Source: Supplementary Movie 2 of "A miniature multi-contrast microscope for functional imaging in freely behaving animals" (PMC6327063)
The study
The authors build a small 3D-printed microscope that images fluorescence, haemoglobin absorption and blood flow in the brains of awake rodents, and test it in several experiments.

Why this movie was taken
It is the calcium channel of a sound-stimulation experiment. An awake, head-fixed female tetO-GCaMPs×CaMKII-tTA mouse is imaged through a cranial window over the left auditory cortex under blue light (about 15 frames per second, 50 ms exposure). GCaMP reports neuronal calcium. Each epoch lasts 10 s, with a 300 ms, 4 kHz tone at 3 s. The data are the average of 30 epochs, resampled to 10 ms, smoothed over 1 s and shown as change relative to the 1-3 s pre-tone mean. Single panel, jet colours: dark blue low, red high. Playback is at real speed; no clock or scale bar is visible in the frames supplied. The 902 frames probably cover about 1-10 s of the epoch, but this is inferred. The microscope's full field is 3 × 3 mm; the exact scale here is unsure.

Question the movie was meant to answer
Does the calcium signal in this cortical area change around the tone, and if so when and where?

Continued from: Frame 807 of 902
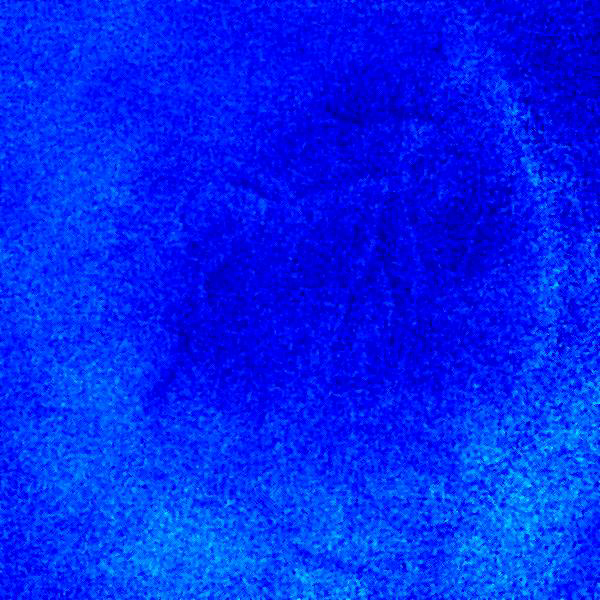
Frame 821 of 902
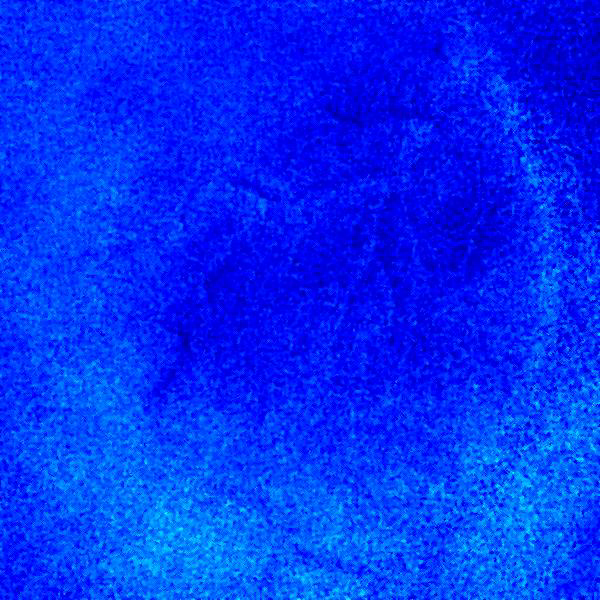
The excitatory tissue continues its slight, shared recovery, about 6.2 s after the inferred tone onset. The central low becomes a little shallower, the far-side band gains gradually and the old main focus's site rises with them, while the outer margin changes least. That the lift continues in the same direction makes residual noise a less likely explanation than I allowed, although 0.14 s is far shorter than the 1 s smoothing, so the two intervals are not independent. No compact focus forms, so this is still not a tone response. A small spontaneous or arousal-related calcium rise, or blood leaving the tissue, would each produce it.

Beside the long vessel, the forked low lines and the thin high lines paired with them persist and if anything strengthen slightly. Vessel emptying would not deepen the lows, so a small brain shift is still the likelier cause. The low edges just below the winding vessel and near the long vessel's upper end also persist, in keeping with the same shift.

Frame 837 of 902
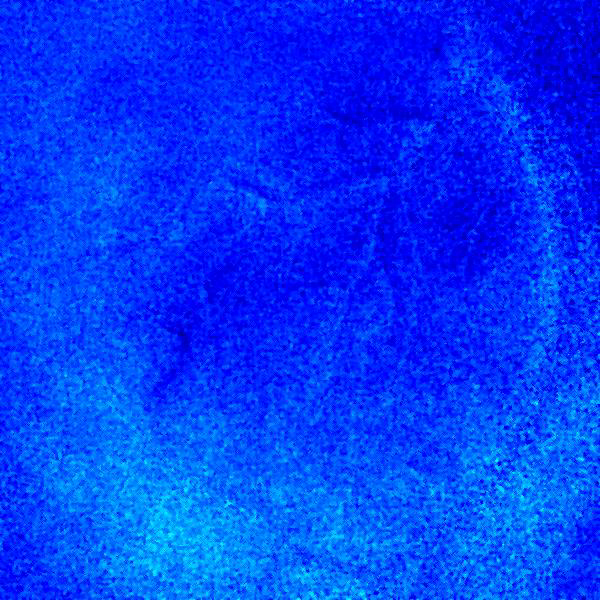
The excitatory tissue keeps recovering, smoothly and together, about 6.4 s after the inferred tone onset. The gain runs from the far side through the central low to the old main focus's site, while the outer margin changes little. The rise stays in place and forms no compact focus, so it still looks like a shared influence rather than a delayed tone response.

Blood is probably part of that influence. In the study's companion blood-volume movie, haemoglobin falls steadily across the cortex as this signal rises, and it is now below its pre-tone level over the far side and centre, which would let more fluorescence out. Spontaneous or arousal-related calcium may add to it, and the two recordings need not share epochs.

The low edges near the long vessel's upper end and just below the winding vessel persist while the tissue around them lifts. They say little about filling, because they belong to paired edges on probable veins, and thin high lines stay sharp beside the low ones near the long vessel. The brain shift has therefore probably not settled.

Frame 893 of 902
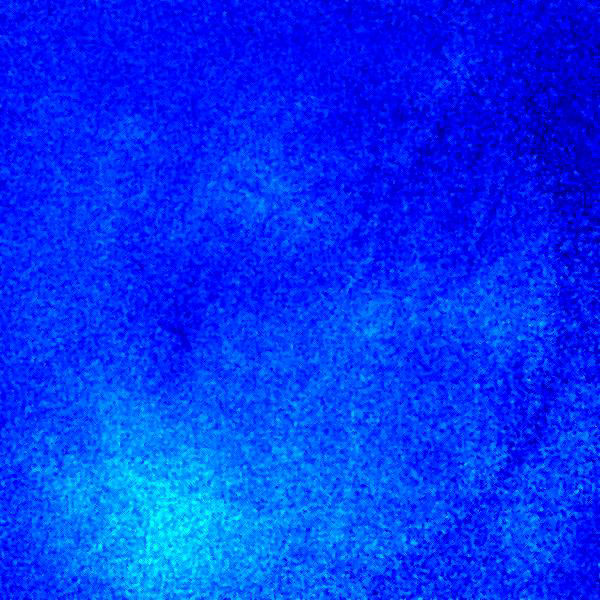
Excitatory tissue on the far side of the window gains signal, reaching its highest level of this second late rise about 6.9 s after the inferred tone onset, with the gain slowing toward the end. The centre and the old main focus's site rise by a similar amount, but the recovery is no longer shared: the neighbouring edge slips, and the curved margin near the old main focus drops sharply. Probably this is spontaneous or arousal-related calcium favouring one area, since the far side also led the earlier late rise, with falling blood volume adding to it. In the study's companion blood-volume movie, haemoglobin keeps falling across the whole cortex, and by more on the far side than at the edges. Blood loss could therefore lift the far side but cannot explain why the edges dim, where falling calcium or movement is needed. The lateness and slow build argue against a direct tone response, although shortened smoothing at the epoch's end could exaggerate the change.

The high arc at the margin fades, and the paired vessel edges weaken with it, including the low edges just below the winding vessel and near the long vessel's upper end. A brain shift easing explains this best.

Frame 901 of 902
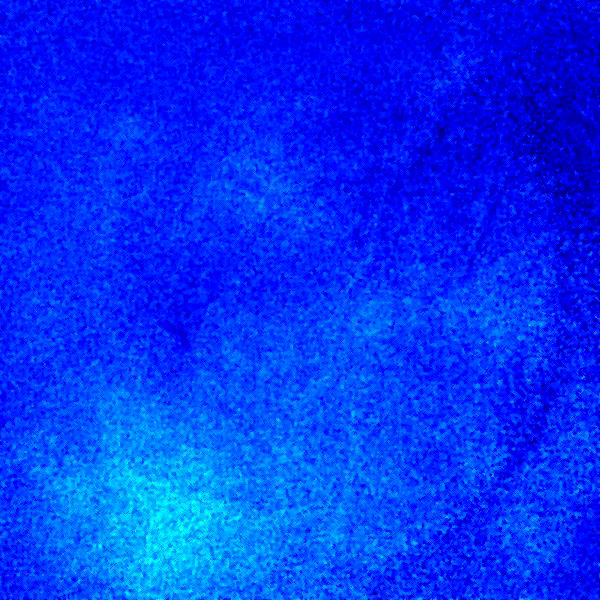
The excitatory tissue barely changes over this last 0.08 s, about 7 s after the inferred tone onset. The far-side region holds its raised level without spreading, so its second late rise has at least paused. The lowest tissue, at the window edge opposite it, sinks very slightly further. Such a short step under 1 s smoothing cannot show whether the rise has peaked, and the same calcium, blood-volume and movement explanations remain open.

The epoch therefore ends with the tone-driven foci gone but the cortex not uniformly back at its pre-tone level. The compact response beginning shortly after the tone is the best evidence for evoked neuronal calcium here. The broad late rises are slower and centred elsewhere, so they are probably spontaneous, arousal-related or haemodynamic. That they survive averaging 30 epochs could mean a loose link to the trial, or simply incomplete cancellation of large slow fluctuations.

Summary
Sound reaches auditory cortex through the auditory thalamus. As excitatory neurons fire, calcium enters and GCaMP reports their pooled activity. Times are inferred, counted from tone onset near frame 201. Before the tone, the cortex shows only weak, drifting signal. From about 0.15 s, calcium climbs in localised foci, peaks at about 1.1-1.2 s, then fades in place, largely gone by 3 s. Smoothing and sensor kinetics stretch this time course, so it shows neither cortical latency nor sustained firing.

As calcium falls, surface vessels emerge as low lines, clearest around 2.0-2.2 s. The study's companion blood-volume movie shows haemoglobin rising in the same vessels and peaking close to 2 s, so absorption by dilated vessels, probably arteries, explains the lines. They fade together by about 3.8 s, while a diffuse low lingers.

Later, the far side rises, peaks at about 4.2-4.4 s, falls, and rises again by 6.9 s without a new tone focus. Falling blood volume probably contributes; arousal- or movement-related activity may too. Paired edges on neighbouring vessels, probably veins, suggest slight brain shifts.

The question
The signal changes after the tone: a compact response builds from about 0.15 s and peaks at 1.1-1.2 s, strongest near the curved window margin, with an upper focus and weaker patches. Frames 1 and 201 show the lower pre-tone state, 303 and 361 the response, and 425-505 its decay.

The movie answers when and where clearly at the tissue scale, but only partly as a question about neuronal calcium. Smoothing blurs latency, blood and movement alter the signal, and no silent trials, other tones or map are shown. It therefore cannot establish frequency tuning, name the fields, or link the late rises to the tone.

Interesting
1. The upper focus disappears before the main one (frames 443-505), mostly because it was weaker: relative to their surroundings the two decay almost in parallel. The small difference may reflect separate low-frequency fields, or the larger blood excess around the upper focus. I am fairly sure of the near-parallel decay, unsure of the remainder's cause. Map several tones and levels, correct for haemoglobin, and compare latencies without smoothing.

2. The post-tone vessel lines fade together, while a diffuse low outlasts them and even deepens in the centre as blood volume falls (frames 463-581). Remaining capillary or venous blood may explain part, and calcium below its pre-tone level the rest. I am confident that blood contributes, less so about the balance. Measure absorption in the same epochs, and identify vessels by flow direction or two-photon imaging.

3. The same far-side region leads both late rises (frames 581 and 901). Blood volume there falls slightly below its pre-tone level in the first and well below it in the second, so part of each rise may be reduced absorption. Edges that dim during the second, although blood volume also falls there, show that blood is not the whole story. The recurrence is clear; the balance is uncertain. Compare single trials and silent trials, track pupil and movement, and image a calcium-insensitive fluorophore.

